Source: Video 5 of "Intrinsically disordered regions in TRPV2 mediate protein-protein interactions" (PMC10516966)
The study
The authors use high-speed atomic force microscopy (HS-AFM) to film single TRPV2 ion channels in membranes, and ask where the flexible ends of the protein, unresolved in cryo-EM structures, are located and what they do. TRPV2 is a tetramer with windmill-shaped domains on its intracellular side.

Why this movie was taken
It is one of four movies (3 to 6) used to look at neighbouring channels over time. Full-length rat TRPV2, made in yeast and purified, was packed densely into soy polar lipid membranes, laid on mica and scanned in buffer (20 mM Hepes pH 8.0, 150 mM NaCl) with the intracellular face up. There are no cells and no fluorescent labels. Colour shows height: dark is low, bright is high. In the paper's overview images, dark background is mica and oversaturated white areas are probably unruptured vesicles. Left: single scans with a clock in seconds. Right: the same area averaged over 3 s. 1 frame/s, 0 to 218 s. Scale bar 10 nm.

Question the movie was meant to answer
Is there any visible contact between neighbouring channels, and if so, where and for how long?

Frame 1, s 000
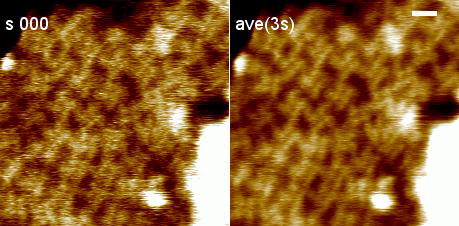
TRPV2 channels sit crowded in a lipid membrane with their intracellular faces exposed to the AFM tip. Each is a tetramer: known structures show four subunits whose transmembrane helices surround one cation pore, while their cytoplasmic ankyrin-repeat domains spread out like windmill blades. In cells, TRPV2 passes cations including calcium, and strong heat or ligands such as cannabinoids can open it. Here the buffer contains no added agonist, so the movie tests not gating but whether neighbours touch, perhaps through the blades or through flexible N- and C-terminal ends too mobile for cryo-EM.

At the start, the protein forms a nearly continuous sheet, bordered by bare mica at one corner. In the 3 s average, its raised material forms a mesh around low pits a few nanometres wide; these could be the channels' central cavities or gaps between them, so I cannot yet outline every tetramer. Raised bridges join many units, but tip broadening can merge close neighbours, so closeness alone does not prove contact. The single scan is grainier, probably from both scan noise and mobile domains. The compact tall spots may be bunched flexible ends or adsorbed protein, and the large saturated mass is probably an unruptured vesicle. Bridges that come and go between the same channels would be informative; one frame cannot show duration.

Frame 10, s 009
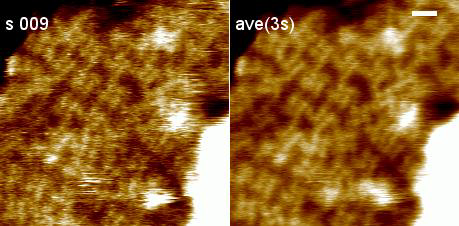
The TRPV2 channels hold their positions over these nine seconds: the 3 s average keeps much the same mesh, with the same curved and triangular pits between the raised material. Dense packing, and probably drag from the mica beneath, leaves the tetramers little room to diffuse or swap neighbours. Many raised bridges therefore last for seconds, which fits sustained proximity or contact, though the tip could still merge close neighbours. In single scans their fine texture changes each second, as expected for mobile cytoplasmic domains plus noise, so I cannot call any one bridge making or breaking.

The tall material is less stable. One spot near the upper membrane border stands out at about 2–4 s and then fades, while the compact spot near the vesicle becomes streaky by 8 s and broader at 9 s, with a second streaky patch beside it. Streaks mean something moves between scan lines, so this is probably loosely held protein or flexible ends, possibly pushed by the tip.

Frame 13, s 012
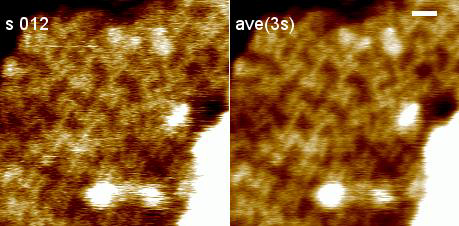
The TRPV2 sheet stays locked in place while the tall material on it rearranges within single seconds. The averaged mesh keeps its pits and most of its bridges, so the channels still show lasting proximity but no clear breaking or making of contact.

The lower tall spot beside the vesicle nearly vanishes at 10 s, returns rounder at 11 s, and by 12 s is replaced by a large spot about 20 nm from a smaller, streaky one. The mesh does not shift with it, so this is probably loosely bound protein or membrane material hopping or splitting on the surface, perhaps pushed by the tip, rather than tetramers diffusing. The faint streaky strand between the pair could be mobile material passing back and forth, and is weak evidence for a channel-to-channel link.

The spot near the vesicle's upper end instead stays put and becomes compact, as if better anchored. Raised patches near the upper border also become distinct, perhaps flexible domains standing higher.

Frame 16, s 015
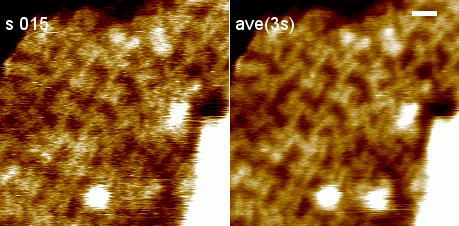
The smaller of the two tall bodies near the vesicle loses its hold on the TRPV2 sheet, while its larger neighbour stays put and turns compact and round. The smaller one breaks into streaks at 13 s, some running toward the vesicle, shrinks to a thin streak at 14 s, and is gone from the 15 s scan, leaving only a faint raised patch at ordinary sheet height. This fits loosely bound material on top of the channels, moving faster than the scan, perhaps knocked by the tip. The 15 s average still shows it strongly, though the latest scans barely do, so that average probably includes later scans and the body may return.

The strand between the pair fades as well, so it was no lasting link. The upper body changes shape each second but stays in place, as if tethered. Beneath all this, the averaged mesh keeps its curved pits and ridges, so the neighbouring channels stay close, with no contact clearly made or broken.

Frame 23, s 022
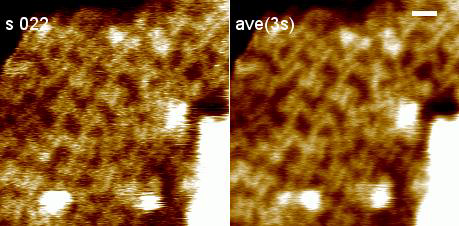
Both tall bodies on the TRPV2 sheet turn out to be loosely held. The smaller one did not lose its hold for good, as I suggested at 15 s: it is back near the same site at 16 s, streaks and thins again by 21 s, and regains some bulk at 22 s. This repeated return suggests a weak tether, with tip disturbance or excursions faster than the scan.

The larger body, fixed since about 12 s, shrinks slightly at 21 s and by 22 s sits about 17 nm farther from the vesicle. The vacated site shows sheet-height protein, so the body probably rode on top of the channels and hopped between binding sites; a lattice rearrangement would have shifted the pits. The 22 s average, which seems to include later scans, hints that it then moves partway back.

Beneath, the same pits and connecting ridges persist in the averages, extending the close neighbour arrangement past 20 s without resolving a contact that makes or breaks.

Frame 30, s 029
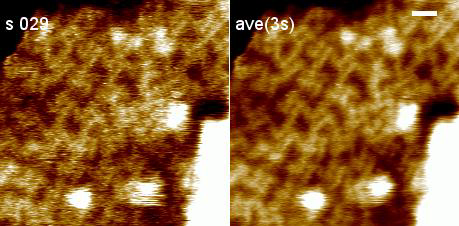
The larger tall body makes one quick return hop and then settles. Between 22 and 23 s it moves about 10 nm back toward its smaller neighbour, the partial return hinted at by the 22 s average, and it stays there as a compact round mass through 29 s. It stops short of its earlier position, so it probably has several binding spots on the channels beneath, some holding longer than others; an unseen tip knock could also have moved it.

The smaller body regains bulk from about 24 s but never settles, with streaks and a changing outline in most scans. It stays within a few nanometres of one site, which supports a flexible tether. The raised patches near the upper border keep their places, so they probably belong to the channels themselves.

The pits and ridges elsewhere hold through 29 s, extending the close packing of neighbours. Ridges between the upper and lower tall bodies look lower in later scans, but this could be image levelling, so I do not call it a broken contact.

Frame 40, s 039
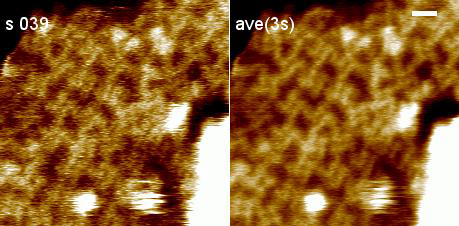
The TRPV2 channels keep their neighbours for another ten seconds: the same curved and triangular pits and connecting ridges recur in the 3 s averages up to 39 s. Crowding alone could hold the tetramers this way, so lasting bridges still do not show that the proteins bind each other.

The tall bodies differ in how firmly they are held. The larger lower one stays compact within a few nanometres of its site, supporting a longer-lived attachment after its hops. Its smaller neighbour remains mobile: it is fairly compact at 32 s, streaks strongly at 36 s, partly gathers at 37 s and is broken into streaks again at 39 s, when even the average is striped. A flexible tether fits this, with tip pushing still possible. The upper body narrows and lengthens around 34 s without leaving, so it probably reshapes around an anchor.

The sheet also parts from the vesicle beside the upper body: the groove along the vesicle's flank darkens over these ten seconds until it nears mica depth by 39 s. Lipid or protein there probably pulls back or detaches. A low patch above the smaller body is slightly deeper by 39 s, but tracking errors near tall objects prevent calling it a broken contact.

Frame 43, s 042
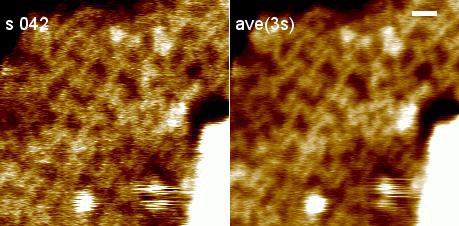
The smaller tall body gathers for a second and then becomes more mobile than before, while the TRPV2 sheet beneath stays put. At 40 s it is compact on its usual site, by 41 s only its lower part holds together, and at 42 s it is broken into streaks spanning over 20 nm and reaching the vesicle's edge. The return at 40 s supports the weak tether, but the wider excursion suggests either a long, flexible attachment or an untethered particle rebinding briefly; tip dragging could exaggerate its reach.

The upper body looks smaller and lower in the 42 s scan, though its average stays tall, so a lasting loss of material is not established. The larger lower body keeps its site.

The averages retain the curved pits and connecting ridges, so these neighbours remain close for another three seconds. The low patch above the mobile body also persists, but nothing shows channels separating there. The streaks toward the vesicle are not evidence of channel-to-channel contact.

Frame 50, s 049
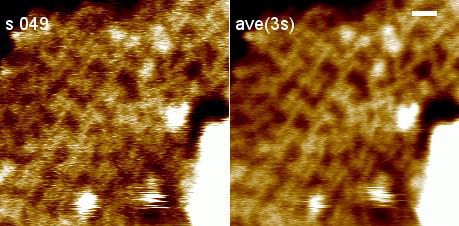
A small part of the TRPV2 sheet rises and stays up while the channels around it keep their places. Between the upper border patches and the upper tall body, a faint ridge begins to stand out at 46 s and is a compact spot from 47 to 49 s, in both scans and averages. The adjoining pits do not move, so this is probably a flexible domain or terminus standing higher, or material settling on a channel, not a tetramer arriving. It does not show a new contact.

The upper body, low and elongated until about 44 s, becomes compact and taller from 46 s, so its shrinkage at 42 s was temporary. The smaller lower body almost disappears at 46 s, gathers at 47 s, then streaks again; a modest bump stays visible beside it, possibly its anchor. The low patch nearby looks shallower by 49 s, which weakens the idea of lost protein. The larger body holds its site, though the 49 s average narrows, hinting at a coming change.

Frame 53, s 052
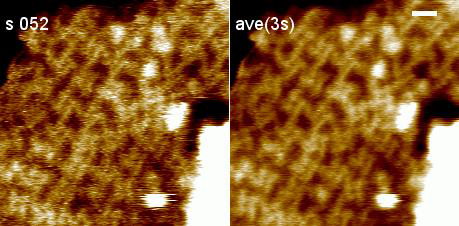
The larger lower body finally leaves its site on the TRPV2 sheet. It is still compact at 50 s, shows only thin streaks at 51 s and is gone at 52 s, leaving sheet-height material with pits. It therefore sat on top of the channels, and its long hold was reversible; the tip could have pushed it off. The smaller body, nearly 30 nm away, gathers at 50 s, streaks at 51 s and is compact again at 52 s. It could have captured the lost material, but no transfer is visible.

The mica side of the sheet also moves as one piece between 51 and 52 s: the edge and the pits behind it shift about 2 nm inward together, and the shift fades to nothing about 45 nm into the sheet. The drawn-back edge therefore needs no loss of lipid or protein. The layer may have compacted slightly, or the scan was distorted; a tip disturbance could explain both this and the body's loss. The pits and connecting ridges keep their order through the shift, so neighbours were not exchanged. The spot that rose at 46 s stands out more, so it looks stable, without showing contact.

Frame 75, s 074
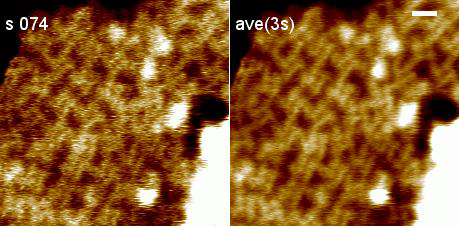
The neighbouring TRPV2 channels outlast the loose material on top of them: the pits and ridges, although they flicker, keep their arrangement through these 22 s, while the smaller lower body alternates between held and mobile. That body is cone-shaped with streaks toward the vesicle at 56 s, bulky at 59 s, and little more than streaks at 63 s, then it gathers by 67 s and is round in the 70 and 74 s scans. A low bump stays beside it even when its mass scatters, which supports a local anchor, though repeated rebinding remains possible. The larger lower body does not reappear in the sampled scans, so its departure looks lasting.

The upper body holds its anchor but shows a small side lobe at 67–70 s, much fainter at 74 s, probably a mobile part reaching over the sheet. The spot that rose at 46 s persists for nearly 30 s, suggesting a stable raised domain or firmly bound material. Contact between channels thus remains plausible but unproven, because crowding alone would keep these neighbours together.

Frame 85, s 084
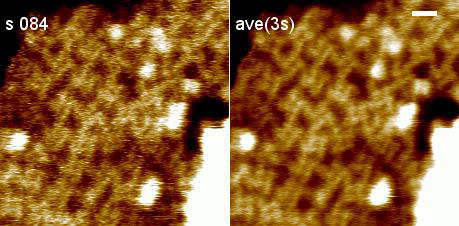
A new tall body lands on the TRPV2 sheet far from the other loose material. Its site is at ordinary height in the 82 s scan but carries a compact mass about 8 nm wide at 84 s. The average already shows it weakly at 81 s, so if averages include later scans, it probably arrived near 83 s. No track leads to it, which suggests capture from solution or from outside the scanned area, possibly the body lost at 52 s.

A second, smaller spot develops differently, beside the membrane gap above the upper body: faint at 76 s, distinct at 79 s and still there at 84 s. This fits a flexible domain rising in place, or small material binding there.

The smaller lower body, streaky at 77 s, is more compact from 79 s and lengthens over its neighbouring bump, as if better held. The surrounding pits and ridges do not rearrange, so neither arrival demonstrates a new channel-to-channel contact.

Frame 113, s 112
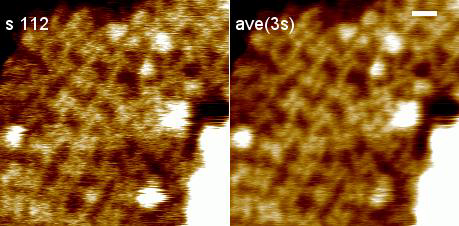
The loose material on the TRPV2 sheet now separates by how firmly it is held. The body that landed near 83 s is still bound 28 s later within a few nanometres of its site, though it is smaller at 89–98 s and bulkier from 103 s, which suggests slow reshaping on an anchor. The upper body broadens over its neighbours without leaving. The smaller lower body keeps its place but loosens: by 103 s only its lower part is tall, and at 112 s it is large in the scan yet only a modest bump in the average. That average probably includes later scans, so it is likely about to scatter or detach, with its anchor left behind.

Among the upper border patches, one of two adjoining raised lobes is still up at 98 s but low from 103 to 112 s, perhaps a flexible domain settling or bound material leaving. Nearby pits and ridges persist, so tetramers keep their neighbours for nearly two minutes, still without a contact clearly making or breaking.

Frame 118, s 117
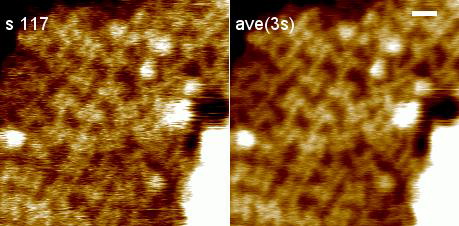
The smaller lower body lets go of the TRPV2 sheet in about one second: it is tall and about 10 nm wide at 112 s, and its site is at sheet height by 113 s and stays so through 117 s. This bears out the loosening suspected at 112 s. Earlier it scattered into streaks, but now almost none are left, so it probably detached outright, perhaps knocked off by the tip. It has returned after earlier brief losses, so five seconds cannot show that it is gone for good.

A low raised spot about 25 nm away, present since about 66 s, sinks to sheet height over the next two seconds. The two losses may be linked, for example by one tip disturbance or shared loose material, but nothing is seen passing between them. The low bump about 6 nm from the body's site does outlast it, faint at 113–114 s and a small distinct spot by 117 s. It is therefore separate from the lost mass, perhaps a raised flexible domain that served as the anchor. The other tall bodies keep their sites.

Apart from these spots, the averaged pits and ridges barely change, so the body was not holding these neighbouring channels together.

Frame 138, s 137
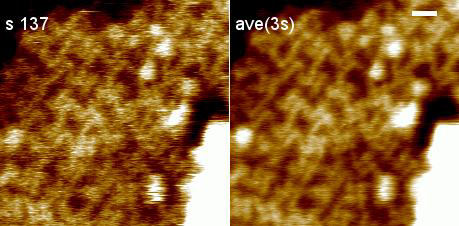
Tall material builds up again on the TRPV2 channels, centred on the low bump about 6 nm from where the smaller lower body was lost. The bump is little changed to 120 s, then becomes streaky and longer at 127 s, throws a streak toward the vesicle at 130 s, and carries a striped mass about 10 nm long by 137 s. The centre of the vacated site stays near sheet height until this mass spreads over its edge at about 137 s. The bump therefore looks like the place that holds material, although recapture after detachment would look the same as a tethered body returning.

The body that landed near 83 s now loosens: compact at 130 s, it is streaky at 134 s and low at 137 s, while its average stays tall, so it may return. A raised spot appears among the upper border patches by 137 s, perhaps the lobe that went low by 103 s, which would favour a flexible domain rising again.

The gap between the upper body and vesicle widens as the vesicle's corner draws back, although tip tracking can exaggerate this. Elsewhere, pits and ridges persist, so neighbouring channels stay close.

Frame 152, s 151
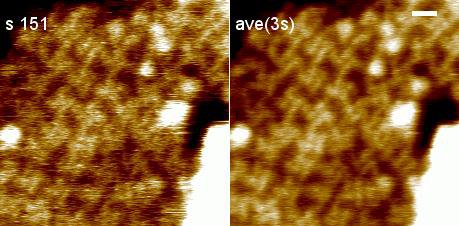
The TRPV2 sheet sheds the material that had rebuilt near the vesicle, this time gradually. The smaller lower body is rounder at 139 s and visibly smaller by 142 s, shrinks further in place through 146 s, and by 149–151 s leaves only a low, streaky patch near sheet height. Unlike the one-second loss at 113 s, this suggests piecemeal detachment or a flexible chain settling onto the channels. The bump beneath is now barely distinct, which weakens my idea of a permanent anchor.

The body that landed near 83 s recovers by 139 s and is compact and round again from 142 s, so its loosening at 134–137 s was temporary, as its tall average had hinted. The upper body is broader than at 137 s but keeps its site.

The vesicle's flank draws back a few nanometres by 139–142 s, uncovering sheet-height material. Nearby pits and ridges persist in the averages, so neighbouring tetramers stay close for over 150 s, with no contact clearly made or broken.

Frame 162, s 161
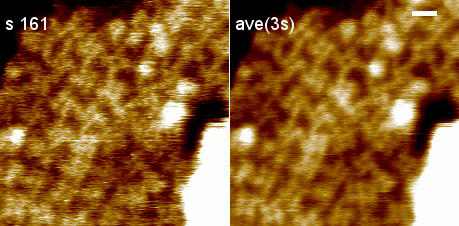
The mica-facing side of the TRPV2 sheet moves inward as one piece between 160 and 161 s. The edge, the pits behind it and the body that landed near 83 s shift together by about 2–3 nm, and the shift fades to nothing about 60 nm into the sheet. The body therefore rode with the channels instead of hopping to another site, and the retreat of the edge needs no loss of lipid or protein, as around 52 s. The layer may have compacted, but the vesicle shifts slightly the opposite way, so scan distortion is also possible.

In the same scan, an interior patch that had stayed at ordinary ridge height begins to stand higher, and the average shows it clearly. One disturbance, such as a slip of the sheet or a change at the tip, could lie behind both. The connecting ridges around it still persist and show no clear new contact.

Near the vesicle, the low patch fades, then a compact spot rises close by at 158 s, is faint at 159 s and gone by 161 s. This site can still briefly capture material, or a flexible domain flicked upward.

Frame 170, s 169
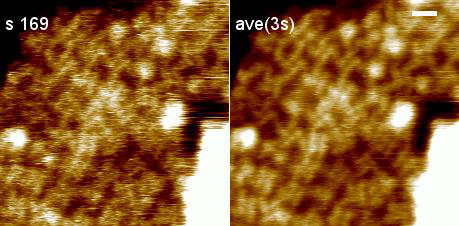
A small part of the TRPV2 sheet rearranges while most channels keep their places. The interior patch that began to rise at 161 s jumps higher at 163 s and fills the pit beside it, and in the same scan an arm of a ridge about 15 nm away drops to pit level. At 166–167 s a groove that had stayed low since the start also fills, so an oblique ridge now joins two raised areas and remains at 169 s. This is the clearest candidate yet for a contact forming between neighbours. It stands taller than most ridges, however, so lifted cytoplasmic domains, tetramers turning in place or material settling on the groove fit as well.

Among the upper border patches, one lobe disappears at 162 s and another stands up about 5 nm away at 163 s, as if a flexible domain or bound piece had moved over. These changes follow within two seconds of the inward shift at 161 s, which suggests a common mechanical cause.

The spot that appeared beside the membrane gap at 76–79 s is still distinct at 162 s but only a faint bump from 165 to 169 s. Loss in place without a track fits a flexible domain lowering after some 85 s, though detachment is possible. The spot that rose at 46 s also dims by 168–169 s but holds its site.

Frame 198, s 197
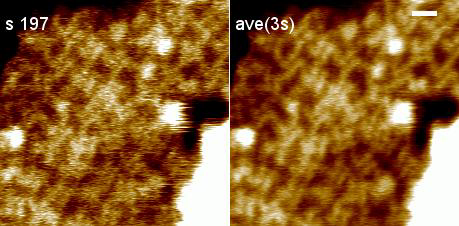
A new compact spot rises on the TRPV2 sheet within one scan: its site is low at 169 s, raised at 170 s and still raised at 197 s. It lies about 14 nm from the oblique ridge that filled a groove at 166–167 s, and no track leads to it. As with the spot at 46 s, a flexible domain may have stood up, or small material bound. The oblique ridge also stays, flickering in height, for these 30 s, while the pits around it settle into a new, stable pattern. If it is a contact between neighbours, it lasts tens of seconds; its height still allows lifted domains or deposited material.

Near the vesicle, a streaky ridge on the low patch is faint at 183 s, about 10 nm long at 188 and 192 s, and near sheet height by 197 s, with a modest bump left in the average. This is probably a little recaptured material or a flexible end lifting and resettling.

The spot that rose at 46 s recovers by 174 s, then shrinks again from 188 s. The interior patch likewise peaks at 188 s and is lower by 197 s. Such reversals in place favour mobile cytoplasmic domains over arriving tetramers. One upper border spot subsides after 178 s, while its neighbour stays tall. Both remaining tall bodies hold their sites, the upper one with a streaky edge toward the gap.

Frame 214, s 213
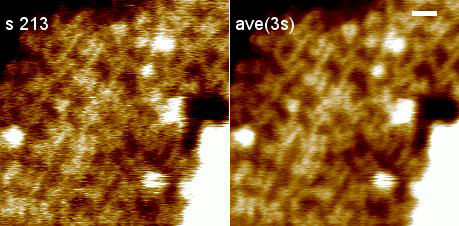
The TRPV2 sheet again gathers tall material at the smaller lower body's site, this time over more than ten seconds. Near sheet height at 197 s, the site carries a small round bump at 200 s, stays modest and streaky through 208 s, then grows taller from 210 s into a mass about 9 nm wide by 213 s. The averages rise steadily too, so the modest bump at 197 s was the start of a return. Gradual growth in place, mirroring the slow loss at 139–151 s, fits piecemeal capture or a flexible chain standing up. The repeated use of one spot suggests a sticky site or lasting tether.

The spot that rose at 46 s recovers its compact shape, again favouring a reversible domain movement. A patch beside the tall upper border spot rises at 202–205 s and mostly subsides by 208 s. The upper body becomes irregular at 213 s without leaving.

Pits and ridges persist, so neighbouring channels stay close, with no contact clearly made or broken.

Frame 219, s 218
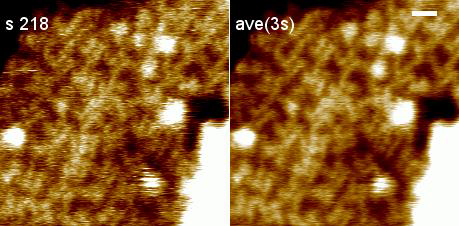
The smaller lower body stops building up on the TRPV2 sheet and loosens again without leaving its site. It is streaked at 214–215 s, gathers into a compact, flattened mass at 216 s, then streaks again at 217–218 s. Switching within a second while staying within a few nanometres again suggests a flexible, weakly held attachment, with tip pushing still possible. The upper body's irregular outline at 213 s was temporary: it is compact by 217–218 s, so it reshaped on its anchor. The tall upper border spot dips at 215–216 s and recovers, no more than flicker.

Most pits and ridges last to the end, so most neighbouring channels stay close for 218 s, much longer than the loose material's rearrangements. This fits sustained contact, probably through cytoplasmic blades or flexible ends, but crowding and mica drag could produce the same stability. The exception is the interior patch that rearranged at 161–170 s: the oblique ridge that filled its groove is still there after about 50 s. It is the one candidate for a contact that forms during the movie, and it outlasts the recording, so its lifetime has only a lower limit. The movie does not show which domains make it up.

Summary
TRPV2 tetramers are packed into a lipid membrane with their cytoplasmic faces up, so the tip mainly senses their ankyrin-repeat blades and perhaps their flexible ends. Raised ridges and pits a few nanometres wide form a mesh that largely keeps its arrangement for 218 s, best seen near the upper border. Individual tetramers cannot be outlined throughout.

Loose tall material is far more mobile. The larger lower body hops at 22–23 s and leaves at 51–52 s. The smaller one repeatedly streaks and gathers and vanishes at 113 s; material then rebuilds about 6 nm away by 137 s, shrinks by 151 s and regrows by 213 s. Another body lands near 83 s and stays bound. Smaller spots rise in place at about 46, 76–79 and 170 s; only the second subsides, near 165 s. The groove beside the vesicle opens to mica depth by about 40 s.

The mica side of the sheet shifts inward as one piece by 2–3 nm at 52 and 161 s, pits and edge together, from slight compaction or scan distortion. After the second shift, a patch of the interior mesh rearranges at 161–170 s and then stays in its new pattern. The system is thus a crowded, nearly immobile channel layer beneath weakly held, changing material, with one local rearrangement.

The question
The movie answers this partly. Raised ridges appear to join neighbouring channels around the pits from 0 s onward. Between clearly separated pits about 9–13 nm apart, the sampled ridges stood above the pits in every 4 s average up to 160 s, and nearly always afterwards. Most apparent contacts therefore last for minutes, although their height flickers.

One bridge may form during the movie: a groove in the interior, low for about 165 s, fills at 166–167 s and stays raised to the end, some 50 s. Nearby, an arm of a ridge drops at 163 s. These are the best candidates for contact made and lost, but the new ridge stands unusually tall, so lifted domains or settled material are possible.

The pattern is compatible with sustained contact on the cytoplasmic side, perhaps through blades or flexible ends. A cryo-EM map of full-length rat TRPV2 lacked density for its first 73 and last 46 residues [PMC4820614], and the isolated human N-terminal end is largely disordered [PMC9510099]. The movie cannot identify the domains, and tip broadening, crowding and mica drag could also make neighbours look joined and stay still. Contact lifetimes have only lower limits.

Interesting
1. Tall material repeatedly gathers near the vesicle. Until 113 s it centres on one site; later it centres on a low bump about 6 nm away. This could be a long tether or a sticky patch; I am moderately sure the place is special, but not why. Lower scan force, terminal truncations or a labelled terminus would help separate tip effects, capture and protein ends.

2. Small spots rise, dim and sometimes recover in place (from 46 s; about 79–165 s; from 170 s). They could be cytoplasmic domains switching height, with low to moderate confidence, since bound material could look the same. Truncated channels, antibody labelling and height traces of isolated tetramers would test this.

3. The interior rearrangement starts in the same scan as the inward shift at 161 s. A small compaction may have pushed neighbours into a new arrangement, or one tip disturbance may have caused both. I am fairly sure the ridge pattern changed, unsure of the cause. Repeating the scan at lower force, with a fixed marker on the mica, would distinguish sheet movement from scan distortion.

